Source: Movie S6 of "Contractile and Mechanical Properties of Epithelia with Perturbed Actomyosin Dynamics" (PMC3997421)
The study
The authors work on dorsal closure of the Drosophila embryo, when a gap in the dorsal epidermis, covered by an extra-embryonic epithelium called the amnioserosa, is closed. They change myosin phosphorylation or actin polymerization in the amnioserosa and combine live imaging, laser cuts and photobleaching to study how its cells contract and what their mechanical properties are.

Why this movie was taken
It is the wild-type reference for comparison with embryos with perturbed actomyosin; no laser cut is described for it. Amnioserosa cells of a live embryo carry ECadGFP (E-cadherin, a cell-cell adhesion protein) and zipperYFP (non-muscle Myosin II heavy chain). The colours are not stated; from the pattern, the red cell outlines are probably E-cadherin and the green is probably myosin. Single panel, confocal, 60 frames, 15 s apart, about 15 min in all. Scale bar 10 µm (printed in the first frame). The exact stage and the orientation of the embryo are not stated.

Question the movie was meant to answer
Where is myosin in wild-type amnioserosa cells, and how do its distribution and the cell outlines behave over time?

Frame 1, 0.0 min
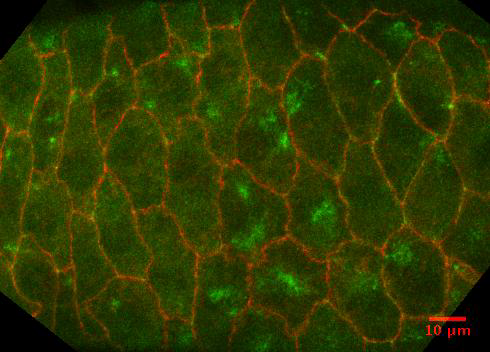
The amnioserosa is a single sheet of large, flat cells filling the dorsal gap of the embryo, and its contraction helps draw the flanking epidermis closed. E-cadherin joins the cells at their apical borders, while non-muscle Myosin II pulls on actin both along those borders and in a meshwork under the free apical surface. From other work, medial foci assemble and disperse in repeated cycles of about 1.5–6 min, so each apex shrinks and relaxes many times while the tissue slowly loses area (PMC4656187). This unperturbed tissue sets the baseline for myosin placement and border behaviour against which altered phosphorylation or actin polymerization can be judged.

At this moment myosin is unevenly deployed. Some cells hold one or two medial patches several micrometres across, others small foci, and many only a diffuse, probably unassembled pool, as expected if neighbours pulse out of phase. Fainter myosin lies along some junctions and vertices. The E-cadherin network (assigned from its pattern, and shown the same way for these reporters in PMC4656187) is continuous, so the sheet is intact and can transmit force. Several borders are wavy, notably around a lower cell with a strong medial patch, suggesting slack membrane around a contracting apex; smoother, bowed borders elsewhere may be stretched. One frame cannot show whether any patch is growing or fading.

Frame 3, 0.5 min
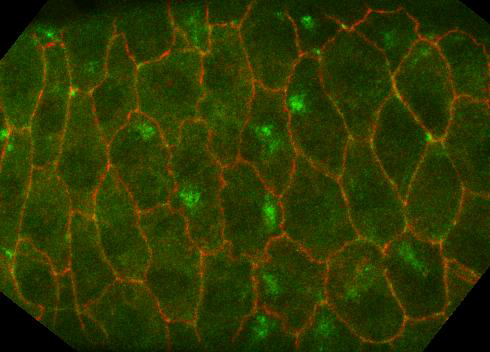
Medial myosin networks are assembling and coming apart cell by cell within tens of seconds, so neighbours do pulse out of phase. A large central patch fades by the first 15 s and is gone by 30 s, and its cell enlarges by about a seventh. The cell beside it loses one of its two patches, while the other condenses against their shared border. That border shifts toward the condensing patch, as if pulling is winning against a neighbour that has just lost its own network. One cell further along, myosin rises from a diffuse pool to a compact patch, the apex loses about a tenth of its area, and its borders draw in and kink. Probably local myosin activation and actin flow gather filaments, and dephosphorylation then releases them. A focus shift is unlikely, since E-cadherin stays sharp and different cells change in opposite directions.

Junctional myosin remains faint, with a few brighter vertices. A single patch can thus come and go well within one contraction cycle.

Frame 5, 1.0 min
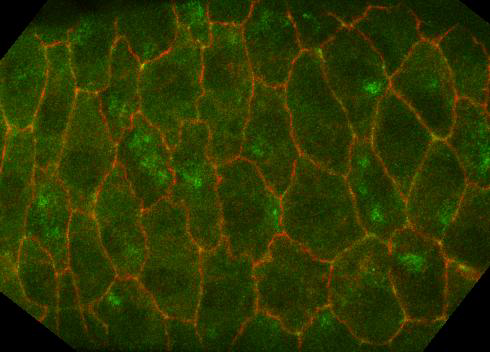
Medial networks that were strong half a minute ago are dispersing while others assemble in different cells, so contractile activity is being handed around the sheet. The patch pressed against its cell border packs closer to it, then dwindles to a thin remnant. The cell above loses most of its two-lobed patch, and the cell beside that one loses its bright focus almost completely within 15 s.

In another cell, to one side of these, myosin intensifies at one end, appears at the other, then spreads as a chain along the apex. That apex loses about a fifth of its area in 30 s, and its borders crinkle as they draw in, so the network is probably pulling strongly. Elsewhere, diffuse myosin gathers within 15 s into a compact patch in one cell and several foci in another; both apices shrink by more than a tenth, suggesting recruitment from an unassembled pool into working networks.

Shape recovers more slowly than myosin: the lower crinkled cell loses its medial patch, yet its borders stay wavy. Some vertex foci also vanish, so they are probably transient rather than fixed anchors, though a small focus shift could contribute there.

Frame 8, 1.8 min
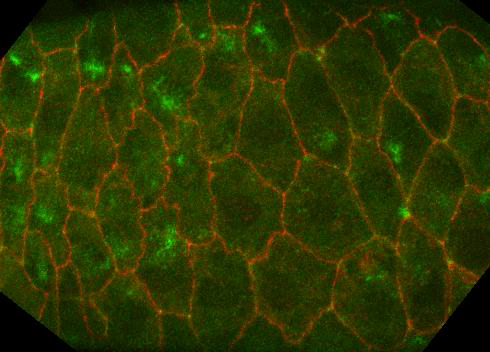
The pulse cycle now shows its order: diffuse myosin gathers, condenses and then breaks up, with the smallest apex coming just after the tightest network. In the cell that carried the chain of foci, the chain packs together by 1.2 min, fragments by 1.5 and is nearly diffuse by 1.8. Its apex reaches its minimum at 1.5 min, almost a third below its size a minute earlier, and is only starting to re-expand at 1.8, still crinkled. Most of that loss came while the network was still gathering, so force probably rises before myosin looks compact. Its neighbour's patch also shrinks to a small focus.

Meanwhile the cells above and below assemble strong networks from almost nothing in about 30 s, and each loses about a sixth of its area. The upper cell's border bends inward as its myosin condenses, consistent with active pulling.

The lower crinkled cell, without a strong patch, enlarges by nearly a fifth and its upper border becomes less crumpled. Its waviness was therefore at least partly reversible slack, probably pulled out by neighbours as well as by elastic recovery.

Myosin also concentrates at one vertex beside the cell whose large patch is dispersing, and that cell's end becomes pointed toward it. Whether this focus is junctional or the edge of a medial network is unclear.

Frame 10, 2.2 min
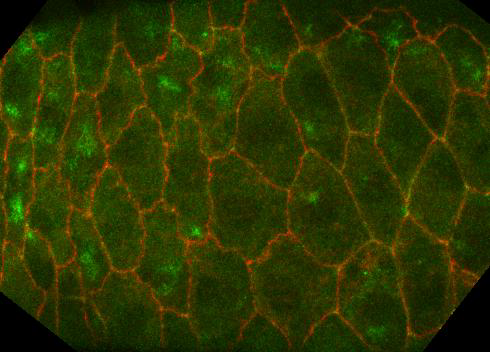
Contraction keeps passing between neighbours, and shape change can now be matched to it on both sides of shared borders. In the elongated cell beside the leftmost strip of cells, diffuse myosin begins to gather at 2.0 min and becomes a medial network by 2.2. The apex loses about a fifth of its area; roughly a third of the loss comes while myosin is still faint and the rest as the network becomes clear. The cells beside it are softening: the small neighbour loses its bright focus and widens, and the next cell over enlarges by a sixth as its crinkled edge smooths. Slack is thus taken up as a neighbour pulls. Below the elongated cell, another apex builds a network and shrinks by a fifth over the same half minute.

One central-left cell loses a focus at mid-length and starts a compact patch at its lower end within 15 s. New local assembly explains this better than travel across the apex.

The vertex focus noted earlier outlasts the adjacent medial patch, then dims. It is therefore probably a separate, short-lived junctional pool. The cell to the right of the large central one also assembles a small patch as its sides draw in slightly, while the large central cell itself has no network and is being stretched.

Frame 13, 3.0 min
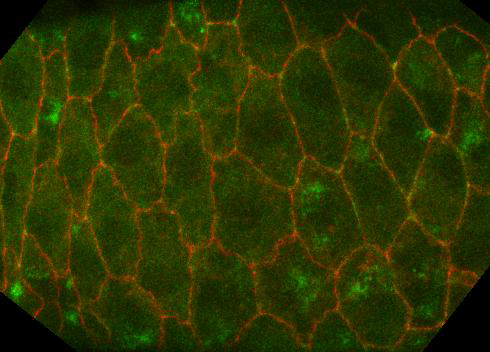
The left-hand pulses are ending while a group of large cells lower in the sheet starts contracting almost together, so neighbours are not always out of phase. The elongated cell that narrowed last loses its network by 2.8–3.0 min. In the adjacent cell of the left-hand strip, scattered myosin gathers into two patches and then one compact mass by 3.0; that apex shrinks by over a fifth, most of it before the mass forms, while the cells flanking it lose their networks. This asymmetry probably lets it win.

In the upper left, one cell's patch is gone by 2.5 min and its apex enlarges by about a seventh. The cell above condenses myosin into a focus, and their shared border buckles into sharp zigzags: contraction and release on opposite sides leave excess membrane.

The cell to the right of the large central one loses its small patch at 2.5 min, then rebuilds a stronger network near the same place, with a second below. Its first assembly was probably a weak or aborted pulse, showing that cells can refire within about 30 s. The lower cells assemble networks by 2.8–3.0 min; this cell and the one below both shrink by over a tenth, while the large central cell between them, still without a network, is stretched to its largest size so far. Mechanical coupling could synchronise them, but chance remains possible.

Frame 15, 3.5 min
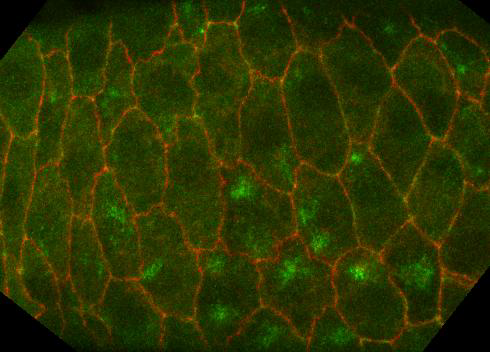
Contractile activity now spreads through the lower sheet as the cluster from the last note recruits its neighbours. The large central cell, stretched and with only diffuse myosin at 3.0 min, gathers a loose network by 3.2 and condenses it by 3.5. It loses nearly a fifth of its area, mostly because its left border moves inward and kinks near the patch, while the cell beyond, lacking a strong network, enlarges by over a tenth. The border it shares with the already contracting cell on its right hardly moves although both shrink, as expected if pulls there balance. Cells below and further left assemble patches within 15–30 s. That a cell fires at its most stretched fits mechanical triggering, but this sequence alone does not exclude chance.

Elsewhere pulses end. The compact mass in the left-hand strip nearly disappears within 15 s, and its apex has widened by about an eighth by 3.5 min. In the upper left, myosin goes first, by 3.2 min; the zigzag border smooths only by 3.5, and only partly. Its folds were therefore reversible slack, taken up once pulling stopped, again with shape lagging myosin.

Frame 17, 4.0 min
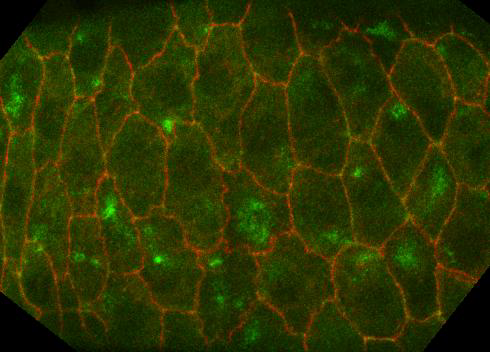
The lower cluster does not contract as one block: the large central cell strengthens its pull while two neighbours let go. Its network becomes one broad, ring-like structure across mid-apex by 4.0 min, probably through inward actin flow, although upper disassembly with lower growth would look similar, and its area falls by over a fifth in 30 s. The right-hand neighbour that contracted against it first loses its upper patch, then much of its lower one. Their shared border, which barely moved before, now shifts toward the central cell, which supports a balance of pulls that has tipped; the neighbour's total area has merely stopped falling. The central cell's left border crinkles. The cell below disperses its network to diffuse myosin and starts to widen while its upper border stays folded.

New pulses start elsewhere. Toward the right, one cell spreads a faint network by 3.8 min, intensifies it by 4.0 and loses a fifth of its area, most of it while myosin is still faint. Near the left, a small cell packs a bright mass and shrinks by almost as much. A leftmost cell also assembles a network, so recruitment is not confined to the cluster's edge, which weakens the case for simple mechanical spread.

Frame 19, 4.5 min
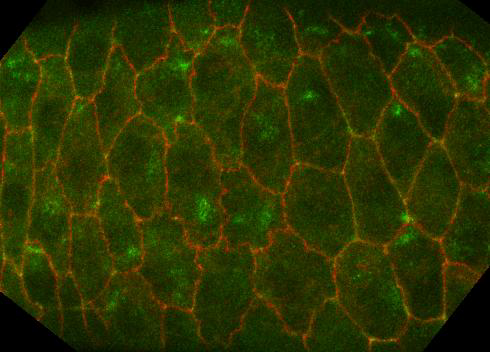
The large central cell finishes its pulse, and myosin assembly passes to the neighbour on its left. Its ring-like network packs into an irregular mass by 4.2 min, then breaks into two weaker patches by 4.5, so the ring was a condensing stage. Its apex is smallest at 4.2, when myosin is densest and some two-fifths below its stretched size at 3.0 min, and it has stopped shrinking by 4.5. The end of contraction thus coincides here with the peak of condensation rather than outlasting it. The cell to its right loses its patch and enlarges by over a tenth, probably because it no longer resists.

The left neighbour goes from faint to loose to compact myosin in 30 s, yet their shared zigzag border barely shifts, probably because two networks pull on it. Foci in the cells below vanish within 15 s, leaving diffuse myosin and folded borders.

Toward the right, the cell that had been narrowing loses its network and enlarges by a tenth. Beneath it, myosin retreats to the upper end of the adjoining cell as a focus brightens at the nearby vertex. Flow toward that junction or separate local assembly could explain this pattern.

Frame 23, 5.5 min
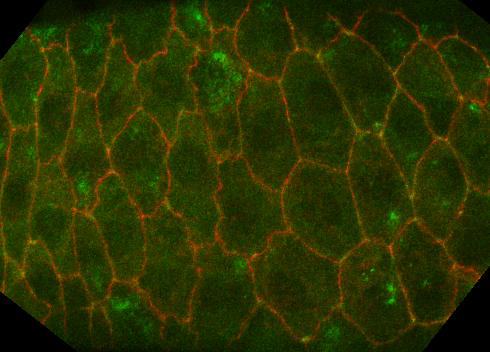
The central contraction cluster switches off, and pulsing restarts in cells above and to the right. The large central cell loses its patches by 4.8 min and enlarges by nearly a quarter, though its left border stays wavy. The left neighbour's mass packs toward its lower end, shrinks to a remnant by 5.0 and is gone by 5.2, leaving that cell slightly narrower.

Above, one cell gathers a focus at its upper end, then assembles a broad meshwork across its upper apex between 5.2 and 5.5 min as it loses a fifth of its area. Its right border moves inward while the adjoining cell, without a network by 4.8, enlarges by a tenth: again pulling probably wins against a softened neighbour. The cell on its other side shows the full cycle, with myosin peaking at 4.8, a minimum apex and a kinked border at 5.0, then re-widening.

To the right, the bright vertex focus disappears as a patch condenses in the cell above and to its left, yet that cell keeps enlarging throughout. Another cell at the right shrinks by over a tenth with only faint myosin. How compact myosin looks therefore does not by itself set the shape change.

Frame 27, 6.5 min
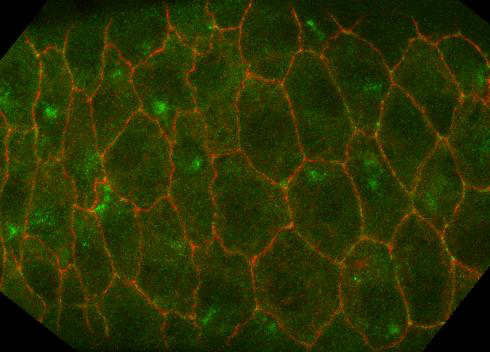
Contraction becomes prominent in the left half of the sheet, where two adjoining cells show that a local network can deform just one end of a cell. The elongated cell's patch extends into a chain by 6.0 min and is diffuse by 6.5. Its lower-right neighbour, nearly without a network at 5.5, gathers myosin at its upper tip, which brightens by 6.0 and stretches along the border by 6.2. That tip pinches into a crumpled finger, still folded at 6.5 as the myosin fragments, and the whole cell loses about a fifth of its area. The round cell above, having lost its faint patches, expands by a tenth into the space.

The meshwork in the upper central cell condenses into a short band by 6.0, and the apex shrinks by a further sixth to its minimum at that moment. Its myosin is gone by 6.5 and the apex has already regained all that loss, so contraction and release follow each other within a minute.

The left neighbour of the large central cell assembles a patch and shrinks by about a tenth, and toward the right another cell contracts by nearly a fifth. The central cell, without a medial network, enlarges by a fifth, and its folded lower-right border becomes smoother, probably because neighbours take up the slack left by its pulse.

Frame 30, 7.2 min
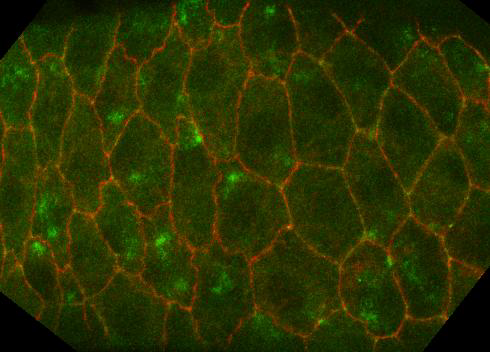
Individual networks again deform single ends of cells, while last interval's pinched finger recovers. The finger loses nearly all its myosin by 6.8 min but its tip opens only gradually through 7.2, and the cell as a whole has not yet regained area. Beside it, the elongated cell, now without a network, enlarges by a quarter: again shape trails myosin.

The strongest contraction is in a lower-left cell between the finger cell and the lower row: patches build through 7.2 min and its apex loses a quarter of its area. Below and left of the elongated cell, loose myosin condenses by 6.8, becomes a chain by 7.0 and splits into fading patches by 7.2, and that apex shrinks by nearly a fifth as a focus appears in the cell beneath.

The left neighbour of the large central cell loses its mid-cell focus by 6.8. A new network then forms against its upper-right border; that end tapers by 7.2 while the lower apex does not narrow. A separate local assembly probably pulls only nearby membrane. The large central cell also restarts, building an off-centre upper patch as its top border shortens, while its border with the quiet cell below is now nearly straight.

One upper-left cell stays narrowed after its patch disperses, as its zigzag border smooths. Slack removal therefore need not mean apical widening.

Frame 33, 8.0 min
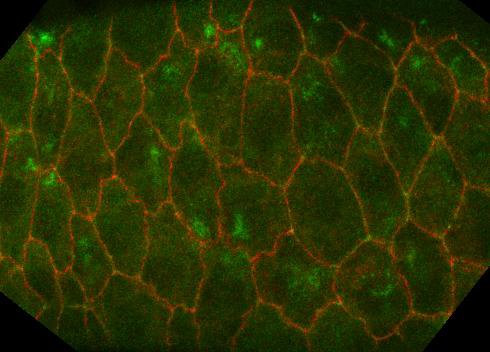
Cells redeploy their contractile networks from one end of the apex to the other, which again points to local assembly. The large central cell loses its upper patch by 7.5 min, leaving a faint streak; a new network appears near its lower end by 7.8 and brightens by 8.0. Its left neighbour keeps its bright upper-end focus until 7.8 and loses it by 8.0, while a second network gathers at the opposite end. That lower end tapers as its border draws inward. The cell below and to the left, whose two patches vanished by 7.8, widens into the space, consistent with a softened neighbour yielding.

The large cell below and right of the central one assembles diffuse myosin at 7.5, strengthens it by 7.8 and disperses it partly by 8.0. Its apex shrinks, its lower corners draw up, and the border it shares with the central cell folds into steps. Because the central cell's new network lies near this border, both cells probably contribute to the buckling.

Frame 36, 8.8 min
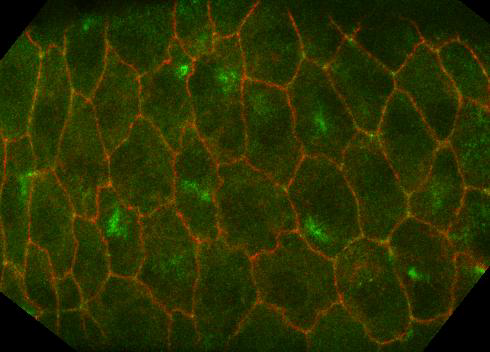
Contraction passes from the large central cell to the neighbours on either side of it, and its apex relaxes as they pull. Its lower network fades by 8.2 min and is gone by 8.5. The cell to its right gathers a network from diffuse myosin by 8.5, brightens it by 8.8 and narrows by roughly a seventh, largely because their shared border yields toward it. The left neighbour disperses its lower-end network, then assembles a mid-apex band and narrows slightly, again suggesting reassembly rather than travel.

Further left, the pair reverses roles: the upper cell's streak disappears and it expands downward, while the cell below builds a compact network, narrows and drops its upper border.

The stepped border below the central cell stays folded although both adjoining networks have vanished, so slack outlives the pull. In the upper sheet, two neighbours condense myosin together and their shared border kinks with little narrowing, perhaps because their pulls balance.

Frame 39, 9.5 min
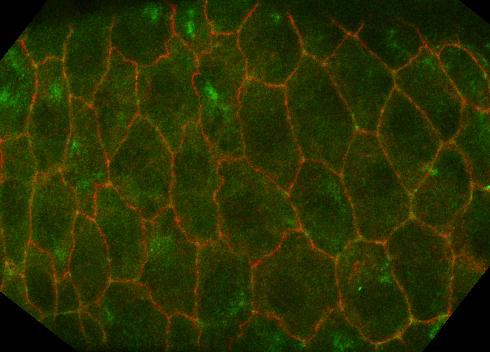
Shared borders now yield toward whichever cell keeps its network, which supports the balanced-pull reading of the last note. In the upper pair that was contracting together, one cell loses nearly all its bright focus by 9.0 min, while its neighbour keeps a patch that is compact and elongated by 9.5. Their kinked border moves toward that patch. The still-active cell loses about a sixth of its area as the released one enlarges by a fifth.

Further left, the cell with the compact network relaxes: its myosin fades at 9.0 and is gone by 9.2, and it enlarges by a tenth. The pull passes not back to the round cell but to the elongated cell on its other side, which gathers a focus at its lower end by 9.0. That end tapers even as the myosin breaks up by 9.5, and the apex shrinks by a fifth.

To the right of the large central cell, the contracting cell spreads its patch along its lower edge, then disperses it, yet keeps shrinking, by a further sixth, so here contraction does outlast visible myosin. Its quiet right-hand neighbour enlarges. The stepped border nearby partly smooths as the cell below widens, so its slack probably gets taken up passively.

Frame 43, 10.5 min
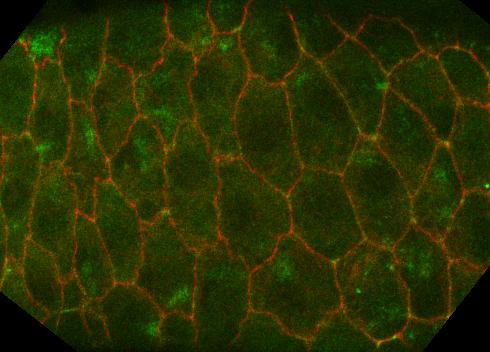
The pulse front moves on: cells that had been pulling let go, and their former neighbours start. To the right of the large central cell, a weak second network lingers as a small focus until 10.2 min and holds the apex near its minimum through 10.0; once it is gone at 10.5 the apex has re-widened by roughly a sixth. In the upper central cell, the elongated patch stretches into a chain, packs near the right border at 10.0 and vanishes by 10.2; the apex is smallest at 9.8 and its kinked left border smooths afterwards.

Toward the lower right, a loose network appears from 10.0, and that cell loses nearly a fifth of its area, more than half of it before the network is clear, while the cell to its left widens until 10.2. In the upper left, another apex loses a fifth between 10.0 and 10.5 with hardly any assembled myosin yet. Early, diffuse myosin may pull, or these cells may be drawn in by others.

In contrast, the bright focus in the elongated far-left cell peaks at 10.0 with only about a tenth of narrowing, probably because the leftmost cell is also pulling. Above it, a dense network assembles by 10.5 as the cell's lower border shortens and crinkles.

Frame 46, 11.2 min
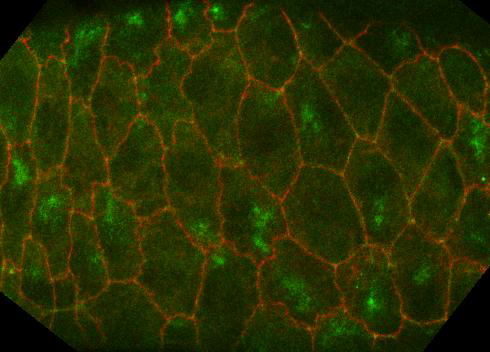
Contraction returns to the large central cell as it and two lower neighbours pull over the same minute, each losing nearly a fifth of its area. Diffuse myosin in the central cell becomes a faint lower patch by 10.8 min, a loose pair by 11.0 and brighter clumps by 11.2. Its lower-right border folds into steps again, now with active networks on both sides. The quiet cell to its right enlarges by a sixth into the space.

The neighbour across that stepped border condenses its patch by 10.8, then spreads it into a loose band, yet keeps shrinking as its lower border draws up. Next to that cell, a broad meshwork packs into a focus as the apex narrows.

In the upper left, the cell that had already been shrinking loses a further sixth, reaching its minimum at 11.0 min just after its network forms, and has barely begun to recover when the myosin is nearly gone, while its right neighbour widens. The dense network at the upper-left edge disappears by 11.0 as the adjoining cell builds one; separate assembly is likely, since E-cadherin borders separate them.

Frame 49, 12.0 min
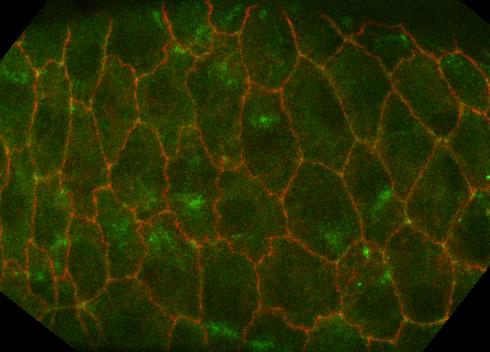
The large central cell and its lower neighbours let go, and pulling passes to cells above and beside them. The central cell's clumps loosen at 11.5 min and are diffuse by 11.8; its area bottoms out at 11.5 and only begins to recover, with its stepped border still folded, so slack again outlasts tension. The two lower cells enlarge by about a tenth. The left neighbour meanwhile condenses a patch higher in its apex and loses over a tenth of its area.

In the upper middle, one cell builds a compact network from diffuse myosin by 11.8 and shrinks by just under a tenth, while its right neighbour loses its network and widens slightly, as the balance-of-pulls reading predicts. Toward the right, another cell's myosin condenses and lies along its right border by 12.0 as that border draws in and the apex loses about a seventh.

At lower left, one cell packs a streak into a dense patch by 11.8 and disperses it within 15 s; its apex shrinks by about a seventh and stays small at 12.0, after the myosin has gone. The quiet cell beside it widens by about an eighth as the next cell's lower end tapers around fragmenting myosin.

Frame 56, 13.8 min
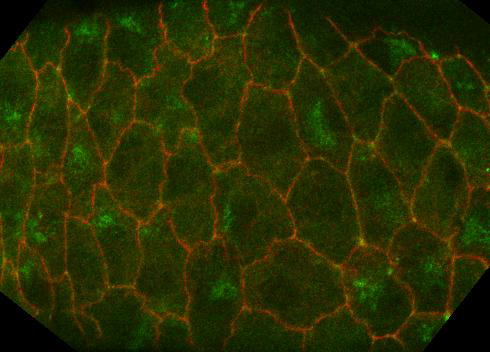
The sheet repeats its handover of contraction, with several cells pulsing fully while others relax. In the upper-middle cell the compact network is gone by 12.5 min, and the apex regains about a tenth of its area, largely by 13.0. Its right neighbour shows clear myosin only from about 13.2, building a long band by 13.8, yet it has been shrinking since 12.5 and loses a fifth overall. Release above therefore probably needs no strong new pull next door, and the neighbour's own contraction again starts before its network is obvious.

The cell to the right of the large central one runs a whole pulse: a dense patch peaks at 12.5, the apex reaches a minimum near 12.8, a fifth below its size at 12.2, and it recovers almost completely by 13.5.

The cell below the large central cell, with no medial network, widens by about a fifth, and their stepped border draws out into a gentler arc. Elastic recovery and outward pulls probably take up that slack together.

Toward the lower right, one cell gathers patches by 13.0–13.2 and shrinks by about a seventh. Its left neighbour widens, then assembles a broad network and loses a sixth by 13.8; stretch may have triggered it, but the timing alone cannot show this.

The central cell restarts with a streak beside its left border, soon after that neighbour's network disappeared.

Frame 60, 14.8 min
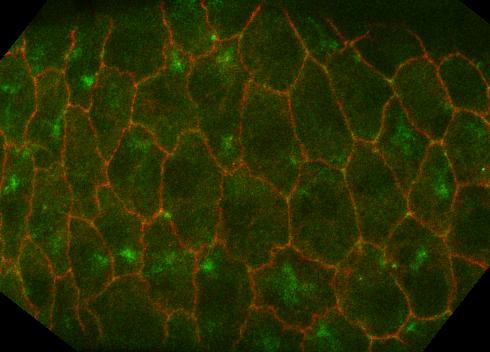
The same lower cells contract again, so at the end of the movie single-cell pulses remain reversible rather than locked in. The cell below the large central cell, relaxed and quiet at 13.8 min, assembles an upper streak by 14.2 and a broad medial network by 14.8. It loses a quarter of its area, one of the strongest contractions so far, and its upper border refolds into steps. Its right neighbour loses its own network by about 14.5 and widens by a tenth, and their shared border yields toward the active cell. Toward the right, another cell shrinks by a fifth with little assembled myosin until the end.

The central cell's streak leaves the left border, rounds up at mid-apex by 14.2 and disperses by 14.8. Flow within one apex probably contributes here, although local turnover could look similar. That cell shrinks by only about a twentieth; its left neighbour enlarges by a sixth and its upper kink smooths out.

Further left, one cell replaces an upper patch with a lower-end one, without visible transit, while the elongated cell above it loses its network within 15 s.

Myosin thus remains mainly medial and transient, within continuous E-cadherin borders.

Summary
The amnioserosa is a contractile sheet in which non-muscle Myosin II gathers beneath each free apex, pulls the borders inward and disperses, while E-cadherin keeps the cells joined. Throughout the movie, myosin went from diffuse to loose, compact and fragmented networks, often within about a minute. A typical pulse removed about a sixth of the apical area in some 75 s, the strongest nearly two-fifths, and recurred about every 3 min, within the 1.5–6 min known for this tissue (PMC4656187). At 0.0 min several lower cells held medial networks. Activity then passed from cell to cell: a lower cluster contracted almost together around 3.0–4.0 min, starting in the cells to the right of and below the large central cell before the central cell itself; the central cell was smallest near 4.2 and relaxed by about 5.5. The left half was active at 6.5, where one cell end pinched into a folded finger, and later handovers ran to the end. The cell below the large central cell was contracted and folded at 0.0 and 3.5, broad and smoother-edged at 6.5–7.0, and contracted again at 8.0, 11.2 and 14.8. Shared borders usually yielded toward the cell with more assembled myosin. The sheet stayed continuous, and the summed area of the central cells changed by only a few percent, less than single pulses, although some peripheral cells ended smaller.

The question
Myosin is mainly medial, in transient patches or meshworks, above a diffuse pool; junctional and vertex signal is fainter, with short-lived bright foci. In the companion movie with activated Diaphanous and the same reporters, the myosin channel outlines the borders strongly, so the medial pattern is not simply a property of the markers. Borders remain continuous but shift, fold near contracting apices and later smooth. The movie answers clearly that myosin is dynamic and border changes reversible. It also shows an order: on average shrinkage is fastest about 15–30 s before medial myosin peaks, and the apex is smallest about 15 s after the peak. The link is loose in single cells, since some enlarge with a bright patch and some shrink with little assembled myosin. Colour assignment agrees with published images of these reporters (PMC4656187); GFP–YFP crosstalk could still produce some of the faint junctional signal. Tension was not measured.

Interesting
1. Border folds outlast myosin. The border between the central cell and the cell below folds repeatedly (most at 3.5, 8.5 and around 12 min), is nearly straight at 7.0, and stays folded at 8.5 after both networks have gone; remnants of the finger pinched at 6.5 persist at 9.5. Membrane may be stored as slack on this timescale. In other work, ruffled amnioserosa junctions are shortened by endocytosis over tens of minutes (PMC6291457), so cutting folded and straight borders while blocking endocytosis would test which process removes these folds.

2. Networks form at one end of an apex and deform that end, then reappear at the other. Contraction may be controlled below cell scale. I am fairly confident of the pattern, but less sure that assembly is local. Faster imaging of myosin with a Rho-activity sensor, or photoconverted myosin, would separate assembly from flow.

3. Neighbours sometimes pulse together (3.0) and sometimes hand over. Across all touching pairs their myosin is almost uncorrelated, yet in nearly every pair the cell with relatively more myosin shrinks relative to the other. Shared borders thus seem to follow a balance of pulls, while timing is largely independent; stretch triggering (the central cell fired at its most stretched, 3.0–3.2) remains a guess. Optogenetically contracting one cell and watching its neighbours' myosin would test it.

